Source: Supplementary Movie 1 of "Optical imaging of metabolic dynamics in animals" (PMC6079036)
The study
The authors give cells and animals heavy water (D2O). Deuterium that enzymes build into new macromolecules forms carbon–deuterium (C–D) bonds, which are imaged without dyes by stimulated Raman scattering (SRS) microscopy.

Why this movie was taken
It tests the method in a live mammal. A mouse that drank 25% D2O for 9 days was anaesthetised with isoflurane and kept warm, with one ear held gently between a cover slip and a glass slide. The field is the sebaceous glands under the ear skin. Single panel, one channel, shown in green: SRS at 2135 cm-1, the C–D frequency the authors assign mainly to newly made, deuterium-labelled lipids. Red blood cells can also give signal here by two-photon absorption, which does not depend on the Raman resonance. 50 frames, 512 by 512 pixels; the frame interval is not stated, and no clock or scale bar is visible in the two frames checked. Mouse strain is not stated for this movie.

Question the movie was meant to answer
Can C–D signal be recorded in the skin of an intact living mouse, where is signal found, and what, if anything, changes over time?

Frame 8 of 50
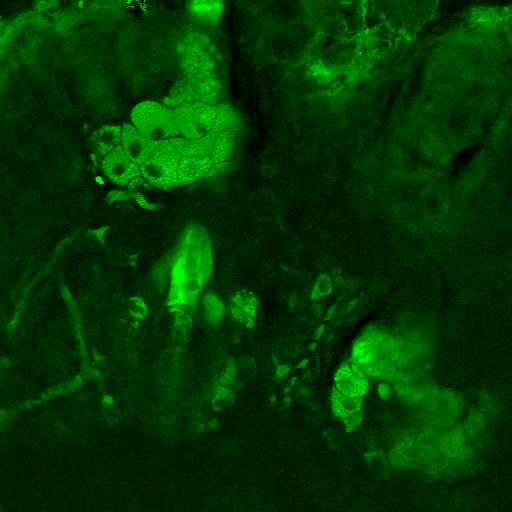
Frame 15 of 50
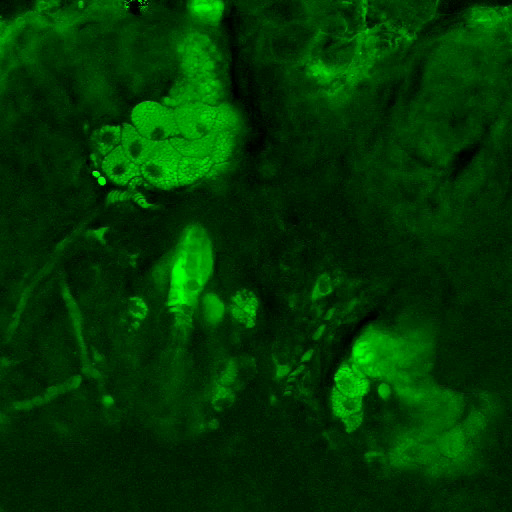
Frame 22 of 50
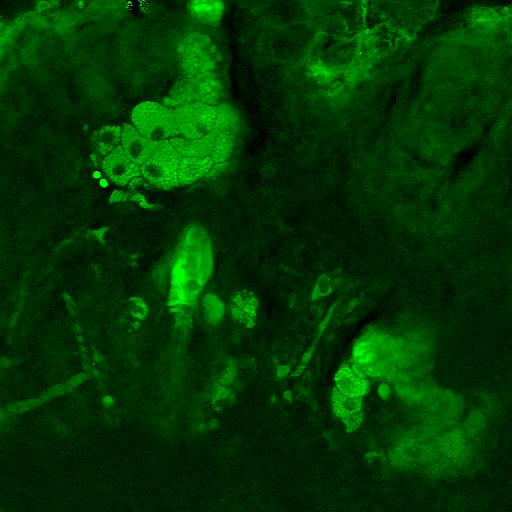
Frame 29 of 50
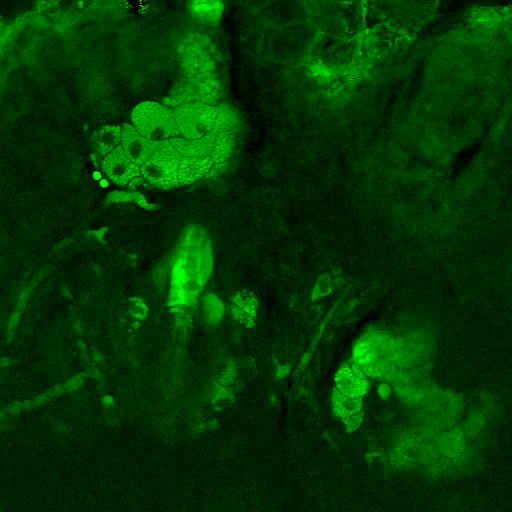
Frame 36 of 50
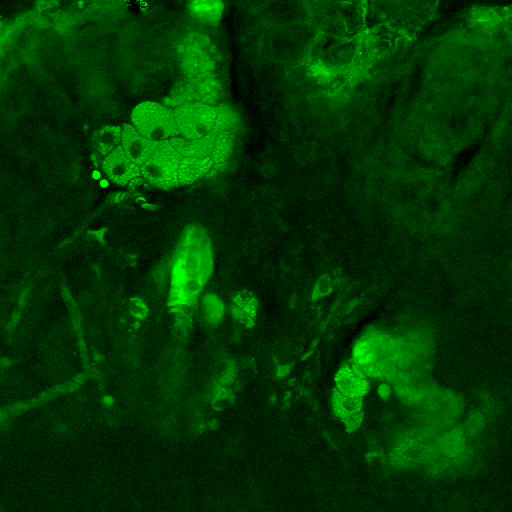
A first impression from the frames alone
Two stationary bodies switch to a bright state one after the other, then round up. Seen: faint crescents lie at the gland rim from the first frames. One becomes a compact bright spot by frame 8. Its neighbour does the same at about frames 12-15. Both then look rounder and slightly farther apart, and stay bright to frame 50 while nearby vessels keep exchanging cells. The notes report equal brightness off resonance, so this is not C-D lipid. Inference: red cells arrested in a small rim vessel changed state one by one, from thin crescents to spheres, perhaps by laser heating or photochemistry of haemoglobin; clotting is an alternative. The stepwise, neighbour-to-neighbour order suggests either a dose threshold or spread from one cell to the next. If the laser is the cause, this is an early sign of photodamage that a stable lipid signal would not reveal.

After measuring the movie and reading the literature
Two blood-vessel bodies flare and round up
In one living mouse ear, two small bodies, probably stalled red blood cells, turned very bright and rounder one after the other during laser imaging, and in the paper's own control recording one of three measured small vessels lit up the same way and stopped; whether the laser caused it was not tested.

No power series, unscanned skin, blood-cell label or second animal exists here, so the cause is untested. What is seen is narrower but clear.

Beside the upper sebaceous gland, two small bodies turn bright in turn: A from frame 6, B at frame 13. Both reach a plateau within a few frames and stay in place to frame 50. Both become rounder, though B later loses some roundness, and their centres move from 8.8 to 11.7 px apart. A third rim site stays dim. Drift is under half a pixel and the gland is almost unchanged. Earlier stillness is a visual judgement, because the correlation measure does not separate the rim from a flowing vessel. Brightness is clipped, so equality off resonance cannot be measured; persistence can.

The paper's off-resonance control holds the best evidence on identity. Movie 3 begins with both spheres present. The neighbouring arched vessel, full of red cells, exceeds its whole Movie 1 range from frame 7, and separate round bodies merge into a fixed bright mass. The vessel it joins loses over half its signal and nearly all its frame-to-frame change by about frame 13. Two control vessels do not convert. So the count is 1 of 3 measured vessels. Conversion inside a red-cell column, and a diameter near 5 um by my scale estimate, make red cells the likely identity of the rim bodies.

Laser injury is my preferred cause, by inference. Against it, the joined vessel dips at frame 4, before clear brightening, so stasis may lead; a slow control vessel did not convert; and the ear was compressed. Some signal and movement return after frame 28, partly from new bright bodies, so lasting blockage is not shown. Heat, haemoglobin photochemistry and clotting cannot be separated. Two rim events cannot show neighbour-to-neighbour spread, and one remote site also lights up. Movie 2 has one body that brightens, moves and fades, which is ambiguous. All three movies share one field of one mouse.

Fig. 1d contains the event without comment: one rim spot at 0 s and a second beginning at 9.9 s, matching frames 10-13 by eye. The text separates changing blood from steadier SRS signal; these two bodies are steady and not SRS. Signal rise as a photodamage marker is known (PMC4208781). What remains new is this single-body and single-vessel form in an SRS channel. A power series with an unscanned neighbouring field would decide the cause.

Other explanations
1. Stasis or clotting from ear compression or anaesthesia, laser only reporting (about 20%). For: slowing may precede brightening; only 1 of 3 vessels changed although all were scanned. Against: it does not by itself give a severalfold signal rise with discrete round bodies. Clotting could also follow laser injury. 2. Heat sphering versus haemoglobin photoproduct: both laser-driven, not separable here. Dark speckle inside the mass may be detector overload. 3. Pigmented or immune cells (about 7%): possible for the two rim bodies alone; conversion within a red-cell column argues against. 4. Focus change (about 3%): neighbouring gland unchanged. 5. New C-D lipid: excluded by persistence off resonance. 6. Neighbour-to-neighbour spread: not testable with 2 rim events; 1 remote bright site in Movie 3 shows contact is not always needed.

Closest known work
Nearest opened: PMC4208781 (by passage). Same: signal rising in several spots as a marker of photodamage during label-free picosecond CARS imaging, in living mouse brain with blood flow visible until the final phase; it cites earlier fluorescence enhancement in irradiated blood cells (Pestov 2010, not opened). Left as new here: single small bodies brightening and rounding in an SRS/absorption channel, and a vessel doing so as its flow falls. PMC8913696 (by passage): transient absorption and SRS of flowing and stalled capillaries in mouse brain; no brightening in the passages read. PMC10939229 (term search): photodamage-monitored label-free imaging; no match for blood. PMC5430894 (search result only): two-photon imaging of human skin capillaries.

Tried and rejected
Dropped on checking: dwell-dependence as a finding (a slow vessel did not convert); the Movie 3 frame-2 flash (within Movie 1's range); pre-onset correlation as proof of stillness (flowing vessel overlaps); lasting blockage (partial return after frame 28). Equal brightness off resonance: clipped, not testable. Movie order 2-1-3: Movie 3 after the change in Movie 1 is supported by both spheres being present at its frame 1; the place of Movie 2 rests on small offsets that a wavelength shift could also give. First downstream kymographs used misplaced coordinates and showed no flow change; replaced by lines on the vessels. In Movie 3 the low control vessel's mean also falls (56 to about 47), so part of the general dimming is not specific. Movie 2: one body rises 102 to 213 (frames 1-20), jumps to 376-455 (22-25), moves about 8 px and falls to 83 by frame 39; rim A stays at 60-72, rim B rises 66 to 101 (RGB sum, different colour scale). Its identity is unclear, and unlike the rim bodies it does not stay bright. A check failed (missing module). Nine literature searches gave no direct match; they cover titles and abstracts only.

